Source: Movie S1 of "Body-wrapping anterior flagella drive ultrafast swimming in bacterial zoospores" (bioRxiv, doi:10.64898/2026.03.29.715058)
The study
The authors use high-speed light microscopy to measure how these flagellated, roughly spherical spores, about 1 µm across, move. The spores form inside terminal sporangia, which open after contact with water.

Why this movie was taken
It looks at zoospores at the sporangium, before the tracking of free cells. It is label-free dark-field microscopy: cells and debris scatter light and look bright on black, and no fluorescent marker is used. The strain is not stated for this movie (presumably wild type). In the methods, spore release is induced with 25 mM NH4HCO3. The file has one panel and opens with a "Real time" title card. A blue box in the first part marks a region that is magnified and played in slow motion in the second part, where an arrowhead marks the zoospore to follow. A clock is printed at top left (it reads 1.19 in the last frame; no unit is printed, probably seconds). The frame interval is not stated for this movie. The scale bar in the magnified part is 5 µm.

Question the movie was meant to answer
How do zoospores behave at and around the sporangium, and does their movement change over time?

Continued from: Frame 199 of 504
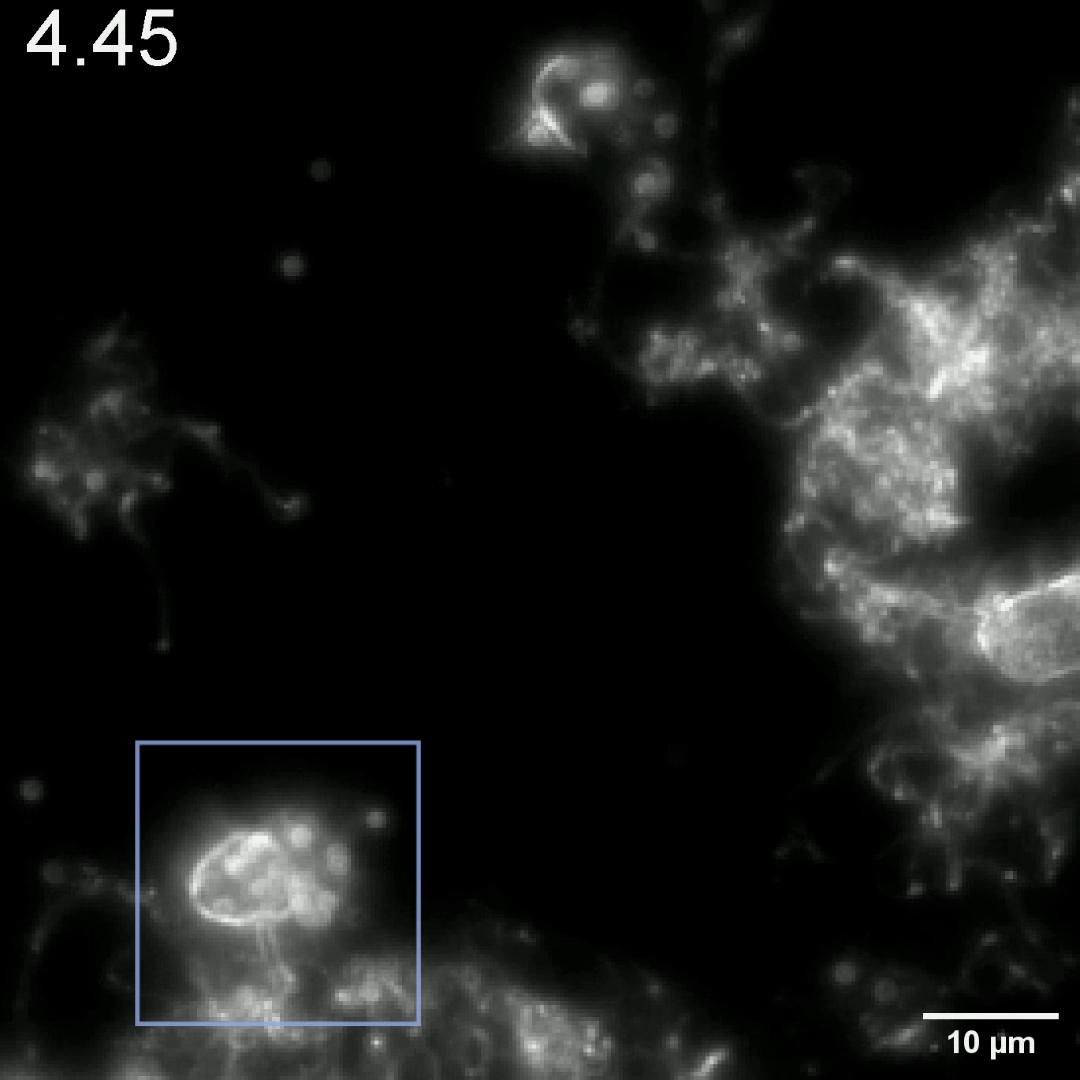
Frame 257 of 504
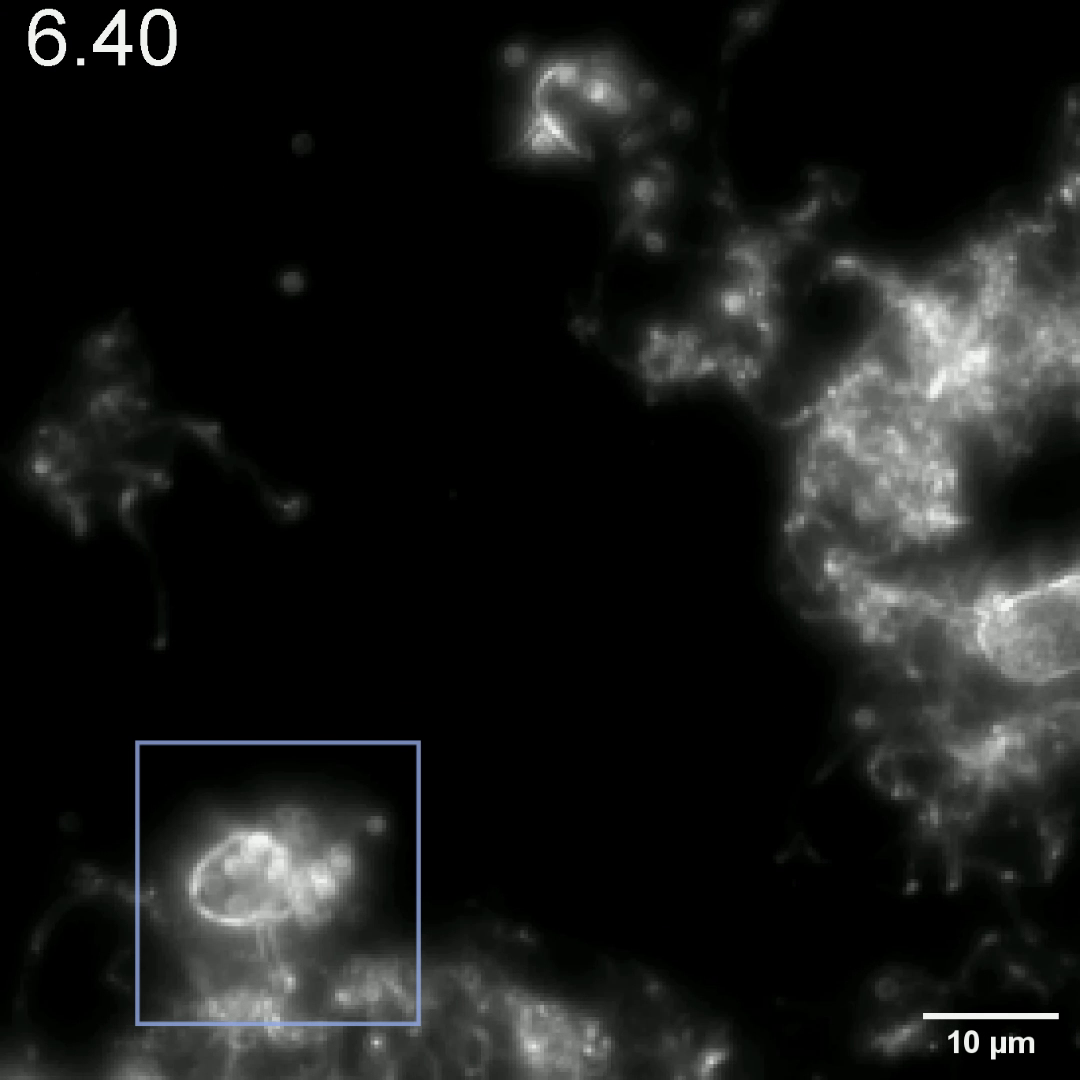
The spores at the boxed sporangium keep reshuffling but remain loosely held. Between 4.8 and 5.4, separate round bodies close up into an intense spot, probably spores overlapping or rising into focus, and then spread again farther from the rim. No exit can be followed there. The outermost body shifts only about 0.5 µm and is now held for over 6 clock units, while the rim stays in place.

A zoospore does switch from being held to swimming at the small clump. A spore-sized body confined there within about 1.5 µm since the first clear images shifts by about 0.65 µm per step at 5.05–5.10, jumps nearly 4 µm by 5.15, and crosses the clump into open liquid by 5.35. If the clock is in seconds, its steps give about 65–95 µm/s, so it left on flagellar power; whether its motors had just started or its attachment had just failed is not visible. Among the upper filaments, two spore-sized bodies already present at 4.45 close up between 5.3 and 5.6, and the spot left there later brightens, through overlap or focus.

The two idle bodies move about 1.5 and 2.5 µm in nearly opposite directions, which fits Brownian motion and argues against a common flow.

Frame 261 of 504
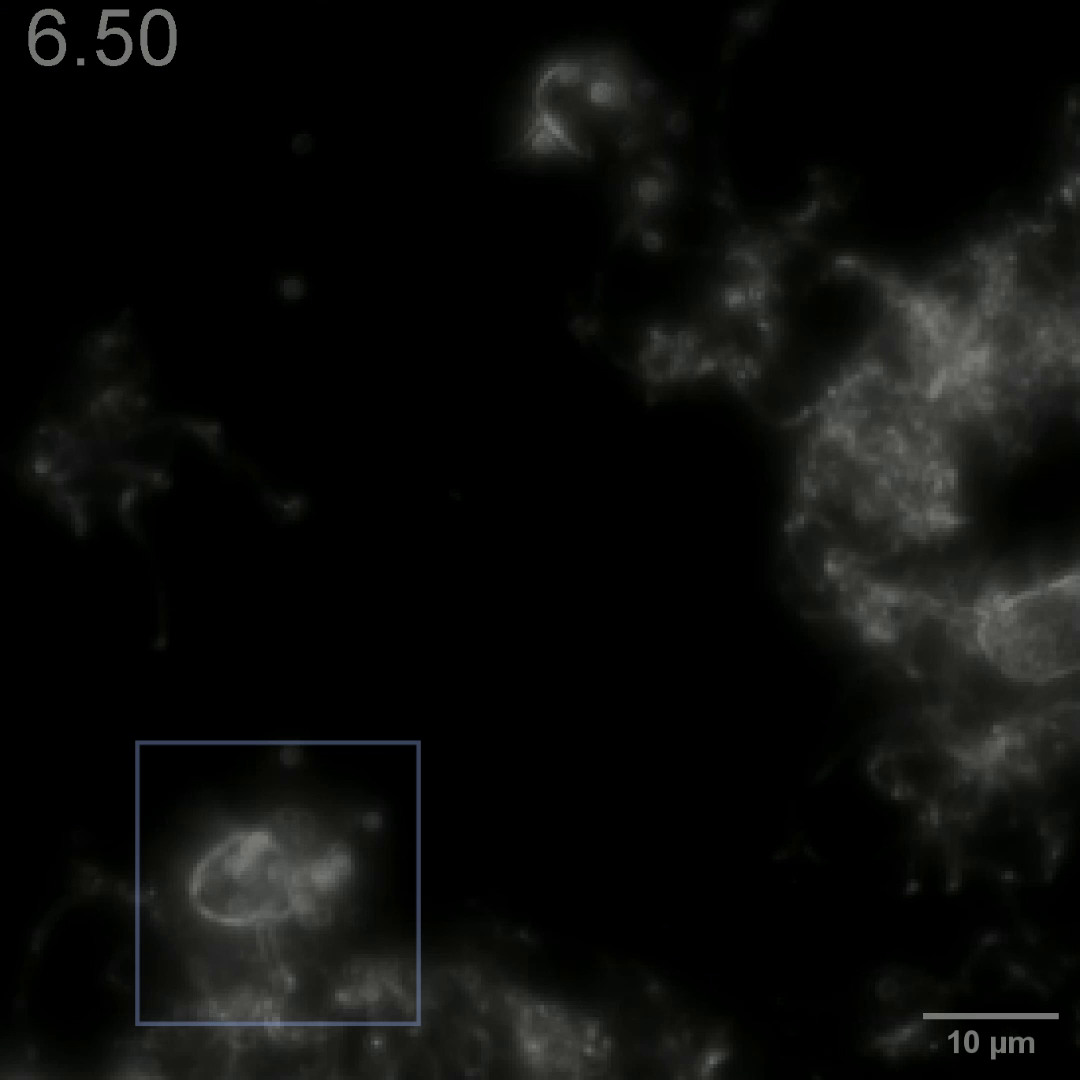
The boxed sporangium now gives its best candidate for a departing zoospore. A round cell, not distinguishable at 6.40, appears at the sporangium's upper margin at 6.45, and by 6.50 a similar cell lies about 4 µm farther out in open liquid. If these are the same cell, it moved at roughly 85 µm/s, far beyond Brownian motion, so its flagellar motors were already driving it hard. It may have broken free from the loose spores, but a passing swimmer entering focus there would look the same, so release is not proven.

Along the edge of the large mycelial mass, another spore-sized body seen at 6.40 moves 3–4 µm by 6.45 and probably another 3 µm by 6.50, when it lies against the dense mass. It is an active zoospore swimming close to the mycelium at about 60–75 µm/s. The outermost held spore and the two idle bodies shift by no more than about 0.5 µm, so a common flow does not explain these moves. Others at the opening remain held, while the overall dimming is the video's fade-out.

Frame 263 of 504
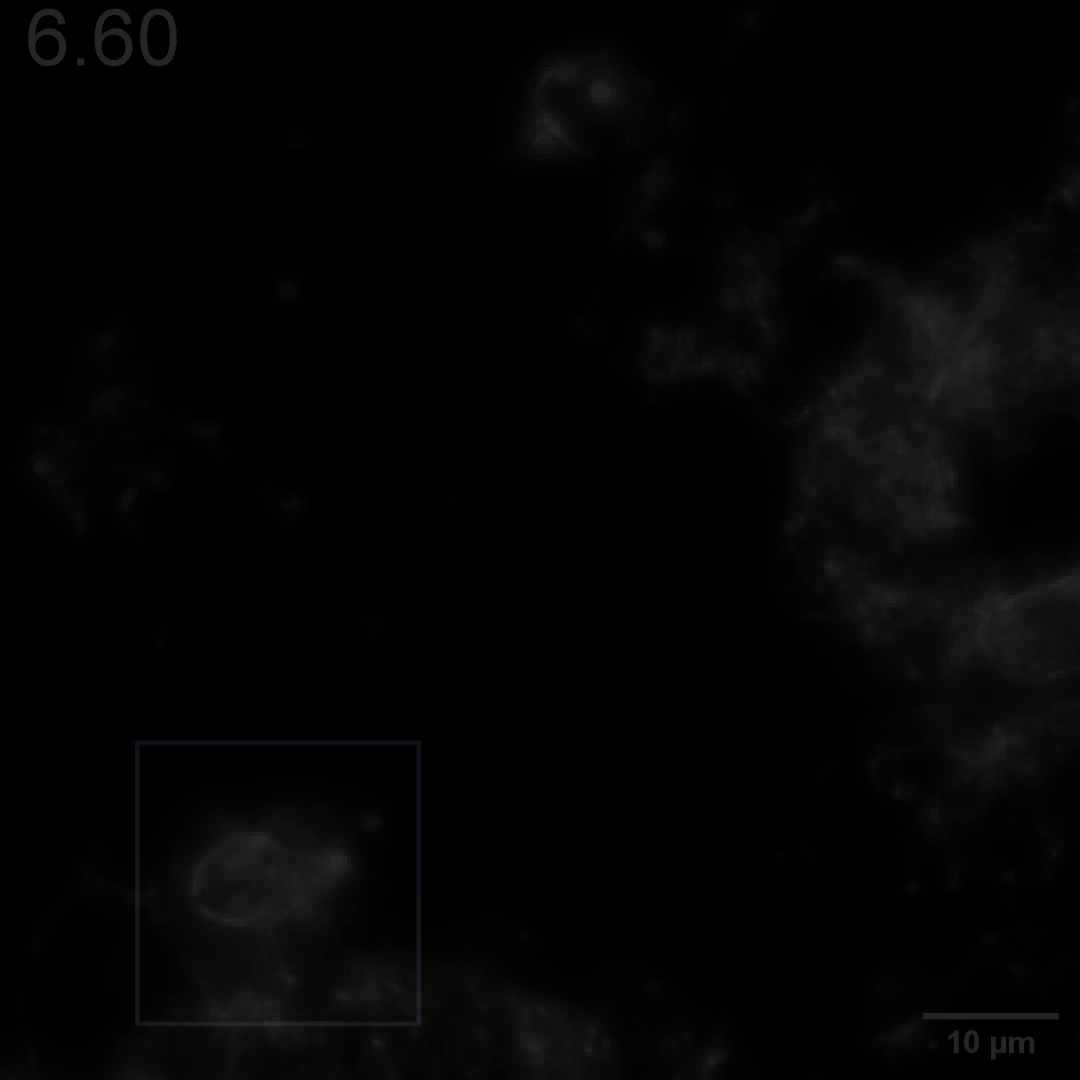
The cell that appeared beside the boxed sporangium keeps swimming away from it. What is probably the same cell lies just above the sporangium at 6.50, about 5 µm farther out at 6.55 and another 6 µm on at 6.60, along a nearly straight line. That is roughly 100–125 µm/s if the clock is in seconds, somewhat faster than the previous step. With so few positions, the rise could be real acceleration, a path turning into the focal plane, or measurement error. The sustained outward course strengthens the case for a motor-driven departure, but a swimmer passing over the sporangium could follow the same path, so its origin stays unproven.

The outermost held spore and the two idle bodies move about 0.5 µm or less, so no current carries the swimmer. The rest of the cluster remains at the opening. Active swimming and retention therefore coexist at one sporangium, while the overall dimming is still the fade-out.

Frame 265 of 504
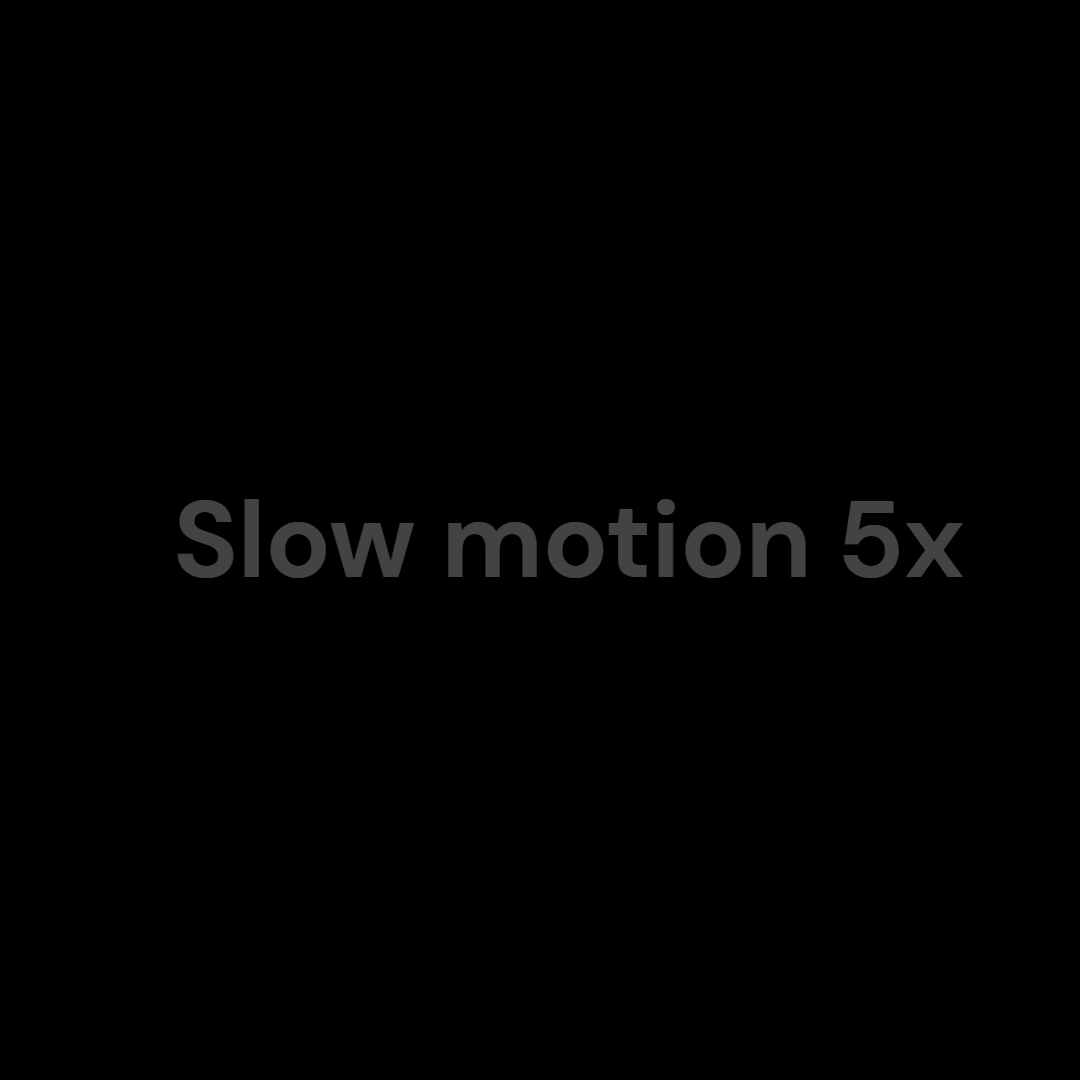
The zoospores go out of view here: the sequence ends at 6.60 and a "Slow motion 5x" card replaces it, so nothing new can be said about release or motor activity. In that last view the boxed sporangium still held its granular cluster behind an intact rim. The outermost spore-sized body still lay about 4 µm beyond the cluster, within about 1 µm of where it was at the start, so it is very probably tethered rather than leaving.

The card changes how speed must be read next. A zoospore swimming at 100 µm/s covers about 5 µm per 0.05 s, too far to link securely to its origin, whereas at one-fifth speed it would appear to move at 20 µm/s. If images were taken often enough, a cell could be followed from confinement into free swimming. The card's duration is not biological time, and the slow sequence may show a different moment from the one just seen.

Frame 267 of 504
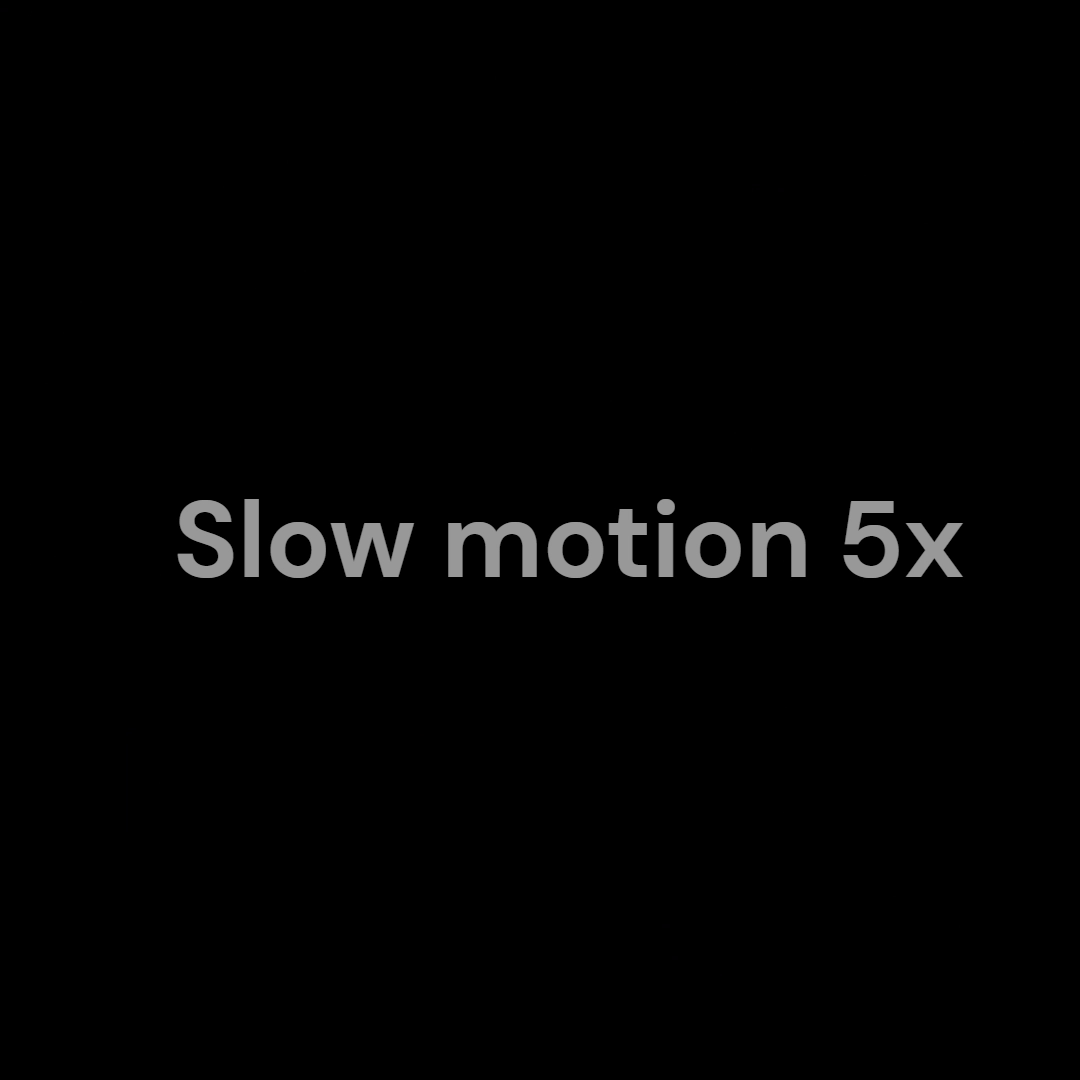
The zoospores and their sporangium remain out of view while the slow-motion card brightens, so this interval gives no evidence of release, retention or motor activity, and no biological time should be counted.

What the slow sequence could separate is how a held cell becomes a swimmer. A roughly 1 µm zoospore has almost no inertia, so if its flagella are already turning when its attachment breaks, it should reach full speed within microseconds, an abrupt jump even at one-fifth speed. A gradual rise over many images would instead suggest motors speeding up, flagella coming into coordinated action, or drag from neighbours and matrix easing. Vigorous wobbling or circling about a fixed point before departure would favour motors that were already running in a tethered cell, while quiet Brownian jiggling would fit motors that were still idle.

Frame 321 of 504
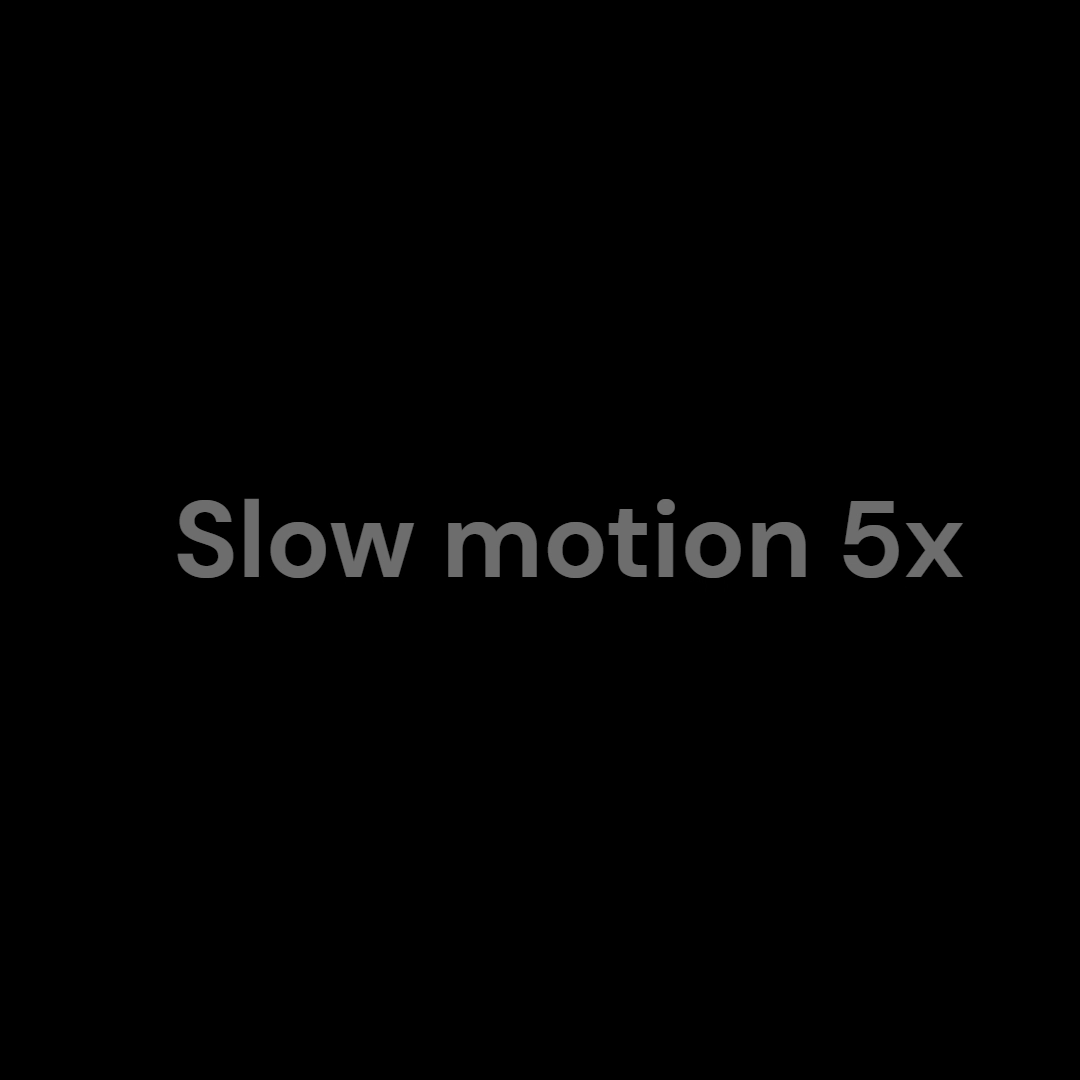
The zoospores and their sporangium remain out of view behind the slow-motion card, which is now fading out. This stretch shows nothing about release or motor activity, and it is not a resting period for the cells.

The remaining video is long enough for about 1.2 s of real time at one-fifth speed and ordinary video rate. That matches the final printed clock of 1.19 and further supports reading the clock in seconds. The real-time part brought about 20 new images per second of playback; at the same rate, one-fifth speed would put images about 10 ms apart. A zoospore swimming at 100 µm/s would then move about 1 µm per image, roughly its own diameter, while Brownian motion would shift a free 1 µm sphere only about 0.1 µm. Held, jiggling and swimming phases of one cell should therefore be separable, although individual flagellar turns, probably lasting 10 ms or less, would still be poorly resolved.

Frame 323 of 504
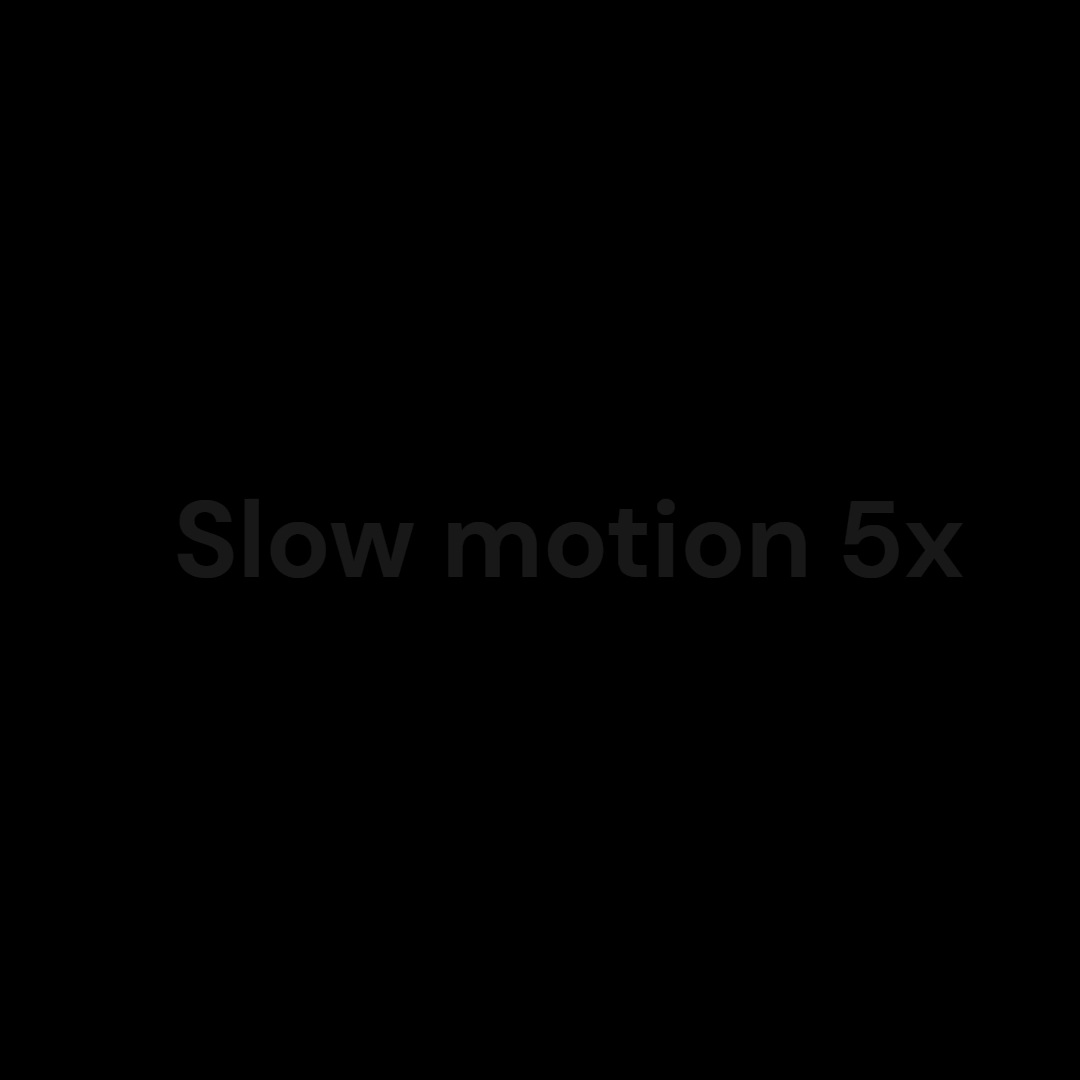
The zoospores and their sporangium are still out of view while the last of the slow-motion card fades, so these two frames say nothing about release, retention or motor activity, and no biological time should be counted.

One caution applies to the coming view. The arrowhead marks a zoospore chosen by the authors, so its behaviour can show what a cell at the sporangium is able to do, but not how often cells do it. The unmarked spores beside it are the useful comparison. If only the marked cell speeds up while its neighbours stay loosely held, the cause is probably local to that cell, such as its own motors starting or its own attachment giving way. If many spores shift together, a current or a movement of the shared matrix or envelope becomes more likely.

